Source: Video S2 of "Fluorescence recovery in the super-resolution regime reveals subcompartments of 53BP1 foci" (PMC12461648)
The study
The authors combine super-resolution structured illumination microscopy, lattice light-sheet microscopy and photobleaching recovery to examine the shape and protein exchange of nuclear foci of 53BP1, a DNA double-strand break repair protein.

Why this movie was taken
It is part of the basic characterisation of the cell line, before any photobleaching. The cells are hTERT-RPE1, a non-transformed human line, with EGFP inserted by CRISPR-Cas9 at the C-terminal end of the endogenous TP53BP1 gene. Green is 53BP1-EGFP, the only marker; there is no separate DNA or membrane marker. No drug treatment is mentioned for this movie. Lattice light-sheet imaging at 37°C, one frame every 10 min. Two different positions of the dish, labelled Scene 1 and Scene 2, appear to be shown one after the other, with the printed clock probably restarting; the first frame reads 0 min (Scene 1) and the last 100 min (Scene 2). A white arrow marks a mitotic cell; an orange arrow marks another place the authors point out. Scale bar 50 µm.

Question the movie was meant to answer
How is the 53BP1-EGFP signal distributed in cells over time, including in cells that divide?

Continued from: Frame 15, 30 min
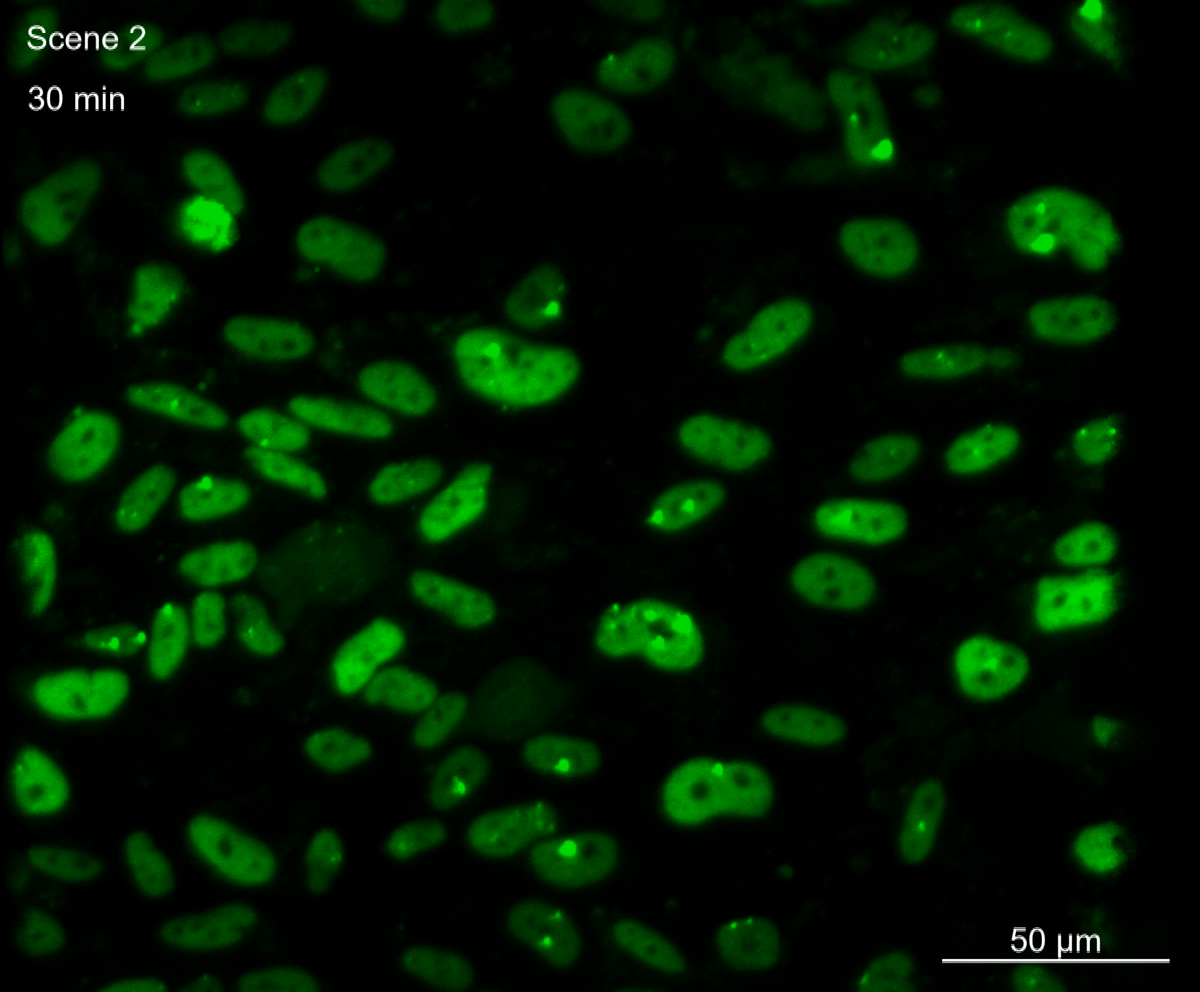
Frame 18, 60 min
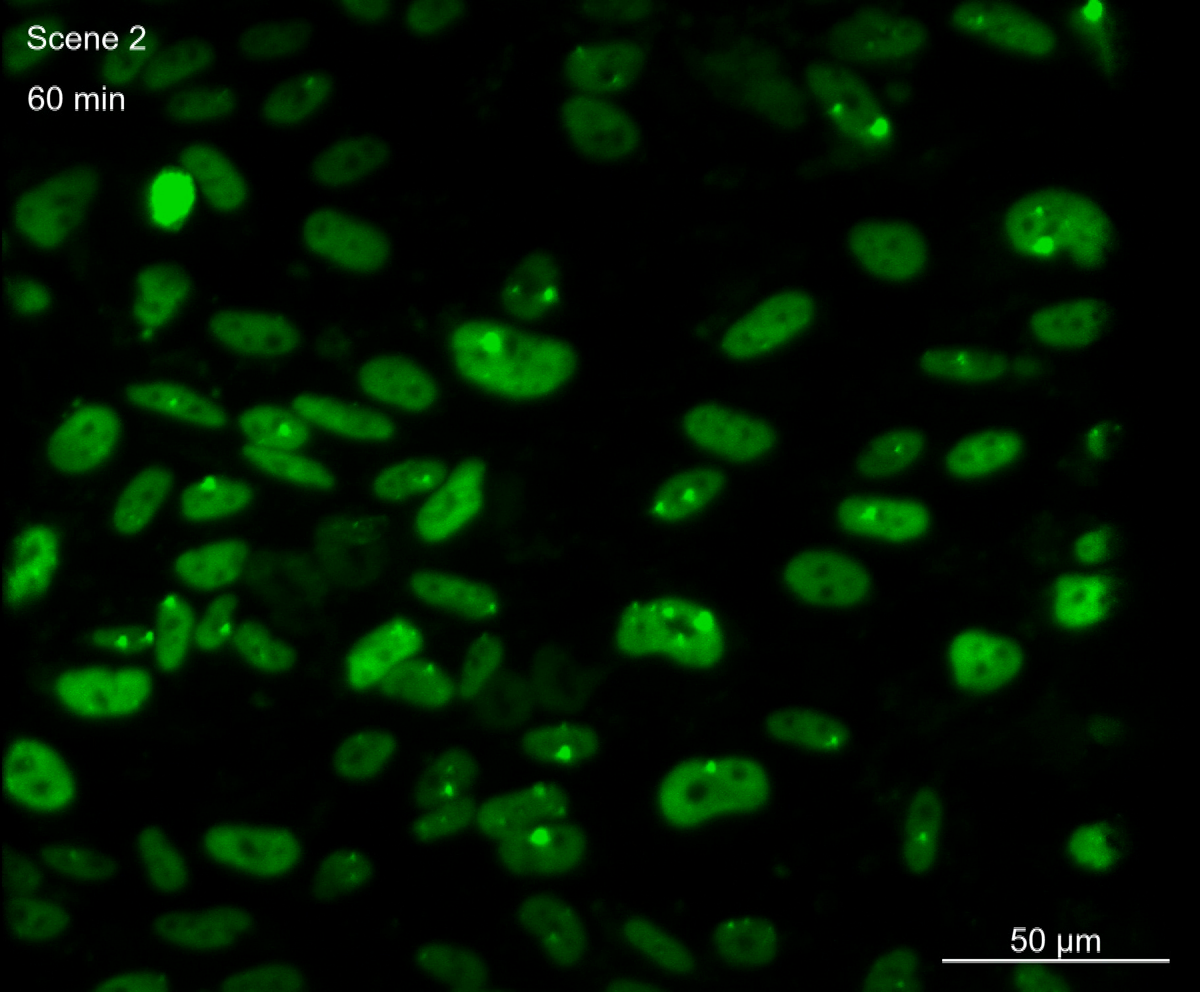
The two cells that entered mitosis here have now each split into two lobes, again without foci on their chromatin. The left-cluster cell stayed rounded through 40 min and was two lobes by 50 min. The cell the authors arrow was still a disc at 50 min, crossed by a faint dark stripe that is probably a metaphase plate seen edge-on, its chromosomes excluding 53BP1, and had split by 60 min. Both took roughly 40 min from releasing nuclear 53BP1 to splitting, like the Scene 1 cell. The lobes have dark interiors, probably separated chromosomes, and none has refilled.

The left cell's bright dots are shared unequally: at 50 min three lay at the margin of one lobe and one near the waist, away from the dark interiors, as expected for cytoplasmic granules.

The orange-arrowed nuclei, daughters of the first division, stay dim and are moving apart. Both still carry small spots 40 min after re-forming, which makes early G1 foci more likely than leftover condensed chromatin.

Interphase recruitment continues: a focus in the left cluster enlarged by 40 min and persists, and a nearby oval nucleus gained foci by 50 min. The bright body re-brightened and became compact and smooth, so its dimming was temporary; pyknotic shrinkage remains plausible.

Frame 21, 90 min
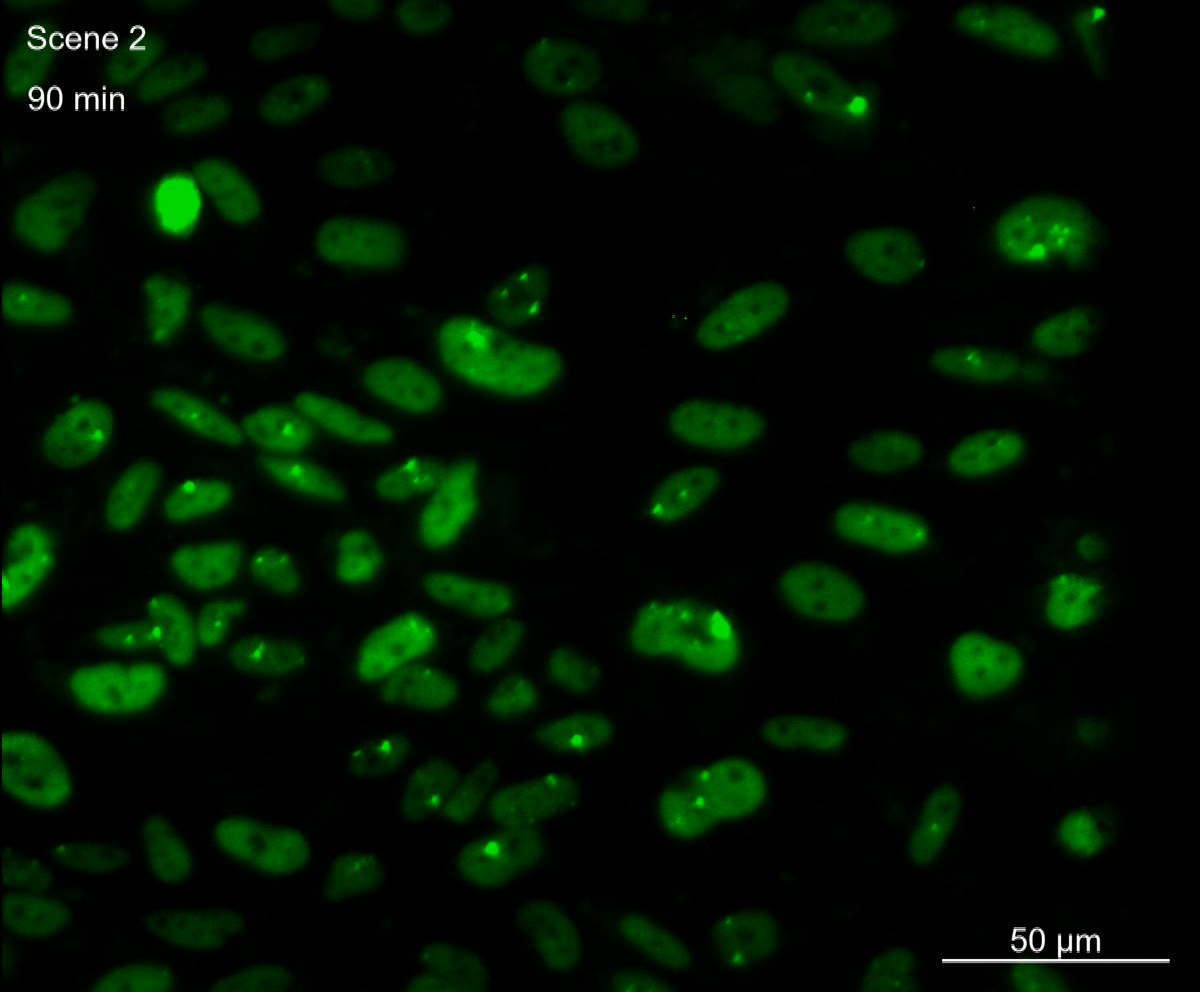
Both divisions finish here, and each pair of daughters rebuilds a nuclear store of 53BP1. The left-cluster pair turned granular at 70 min, while the other pair was still dispersed; by 80 min all four were small nuclei standing out from nearly empty cytoplasm. Nuclear 53BP1 thus returns about 20 to 30 min after the lobes were first seen, probably by import through resealed envelopes. Import alone could brighten the nuclei; new synthesis is not required. At 70 min the left cell's bright dots still lay outside its refilling nucleus, which supports cytoplasmic granules.

The later pair becomes smoother by 90 min, fitting chromatin decondensation. In the left-cluster pair, the orange-arrowed daughter sharpens two small spots, possible early G1 foci, while its brighter sister shows none.

Interphase recruitment continues. An oval nucleus below the later division gained foci at 70 min that strengthened by 80 min and persist. Its nucleoplasm has halved since 70 min, while two neighbouring nuclei lost only about a tenth, so its foci may be drawing on the soluble pool. Loss of unbound 53BP1 is another possibility: degradation of the diffuse protein away from damage sites has been reported after irradiation (PMC4206297). A lower-right elongated nucleus lost its end focus. The bright body stays compact, without resolving its fate.

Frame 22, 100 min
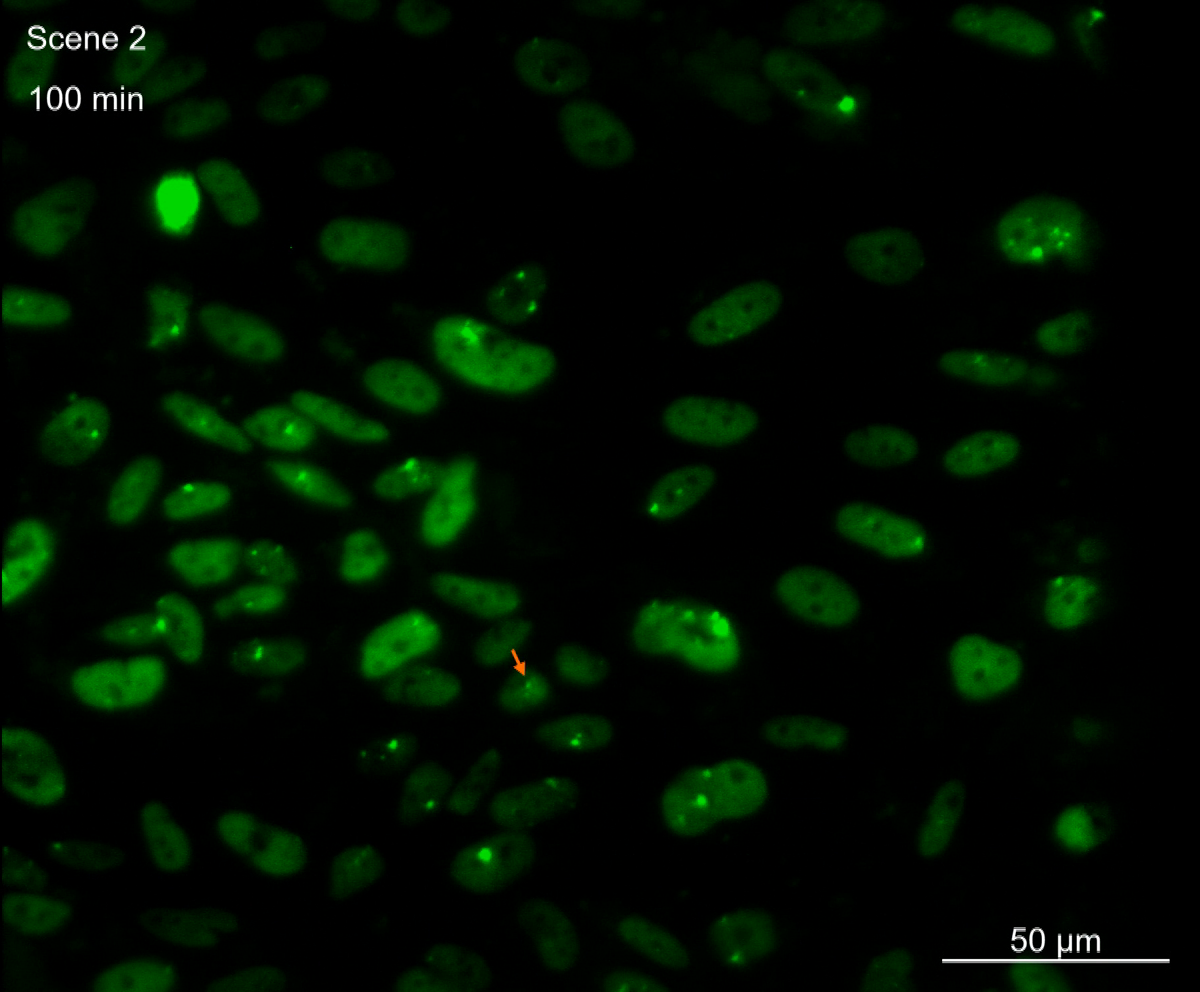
The newly divided cells are beginning to organise 53BP1 inside their refilled nuclei, and sisters do so unequally. The orange-arrowed nucleus, by position a daughter of the later division, now has a distinct spot about twice as bright as its surroundings, where at 90 min there was only a diffuse brighter patch. Its sister is even apart from a faint dot at its edge. The spot emerged after smoothing, so residual chromosome texture is a less likely cause and an early G1 focus more likely. It appears about 40 min after the lobes were first seen, when mitotic inhibition has presumably lifted, but one frame cannot establish that it persists.

The left-cluster daughters differ more clearly: the one arrowed at 80 min now holds three small spots, two of them continuing from 90 min, while its brighter sister has none. A lengthened nucleus that has slid in beside them is a neighbour that already carried a focus, not a daughter.

Among interphase cells, an angular nucleus near the bright body gained a focus. The oval nucleus below the later division keeps bright, compact foci although its nucleoplasm has fallen to about a third of its 70 min level. Its neighbours also dim, by a quarter to two fifths, so bleaching or focus contributes but does not explain all of the loss.

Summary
RPE1 cells hold 53BP1 as a nucleoplasmic reserve that is largely excluded from probable nucleoli, and concentrate part of it into foci. In other work, 53BP1 binds modified chromatin at breaks and mitotic phosphorylation blocks this. In interphase, several nuclei gained foci within 10 to 20 min and others lost them over 30 to 40 min, while some large bodies lasted for most or all of a 100 min scene.

Four divisions interrupted this state. In Scene 1, a granular nucleus (0 min) released its 53BP1 by 10 min, was two-lobed by 50 min and yielded two small nuclei by 80 min. In Scene 2, one cell began two-lobed and had daughter nuclei by 20 min; two others released 53BP1 by about 10 and 20 min, split by 50 and 60 min and had daughter nuclei by 80 min. All three divisions seen from the start thus took about 40 min from release to splitting. Each left a short-lived speckled patch at the cell centre, possibly kinetochores. Envelope breakdown and later import probably drive this cycle of dilution and refilling, so the dimming does not require degradation. Small spots appeared in some daughters.

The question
53BP1-EGFP is mainly nuclear in interphase, diffuse with or without foci, and cells differ widely (0 min, both scenes). In mitosis it spreads through the cell and becomes faint, without clear repair-like foci (Scene 1, 20 to 60 min; Scene 2, 0 and 60 min). It returns to daughter nuclei about 20 to 30 min after lobes appear (both scenes, 80 min).

The movie answers the distribution question clearly, but the details of division only partly. Without DNA or envelope markers, mitotic stages are inferred, and 10 min intervals miss fast steps. Spots last at least 20 to 40 min in some daughters, but whether they are repair foci stays open. Interphase nuclei in both scenes fade by roughly 20 to 45%, probably from bleaching or focus, so dimming alone says little.

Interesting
1. One Scene 1 nucleus keeps dozens of foci in nearly the same pattern, with little 53BP1 between them. This could be extensive, stalled repair or a failing cell. The persistence is clear, the cause uncertain. The authors' photobleaching movie shows compact foci of this protein refilling within about a minute, so a fixed pattern need not mean fixed molecules. γH2AX staining, a death marker and bleaching of such a nucleus would test it.

2. Sister nuclei organise 53BP1 unequally: one Scene 1 daughter keeps a spot from 80 to 100 min while the other becomes even, and the left-cluster pair in Scene 2 has three spots against none. Published G1 bodies are frequently symmetrical between sisters (PMC5751214), so unequal damage, timing or focal plane could explain this. Confidence is moderate for the difference, low for the cause. Finer z-sampled imaging of many pairs, with a DNA marker and mild replication stress, would test it.

3. Foci became commoner in Scene 2 but not in Scene 1. Nuclei with clear foci went from about 22 of 68 to 28 of 65 in Scene 2, peaking near 33, and from about 25 of 50 to 16 of 51 in Scene 1. Opposite trends argue against simple light damage everywhere, though fading may hide weak foci and new daughters add some. Comparing light doses and unimaged fields, with an S-phase reporter, would separate these.

4. One Scene 2 oval nucleus gained foci at 70 min and then lost about two thirds of its nucleoplasmic 53BP1 by 100 min, more than its neighbours. Foci may have drawn down the soluble pool, or unbound protein may have been lost; one cell cannot decide. Proteasome inhibition and whole-nucleus volumes would test it.

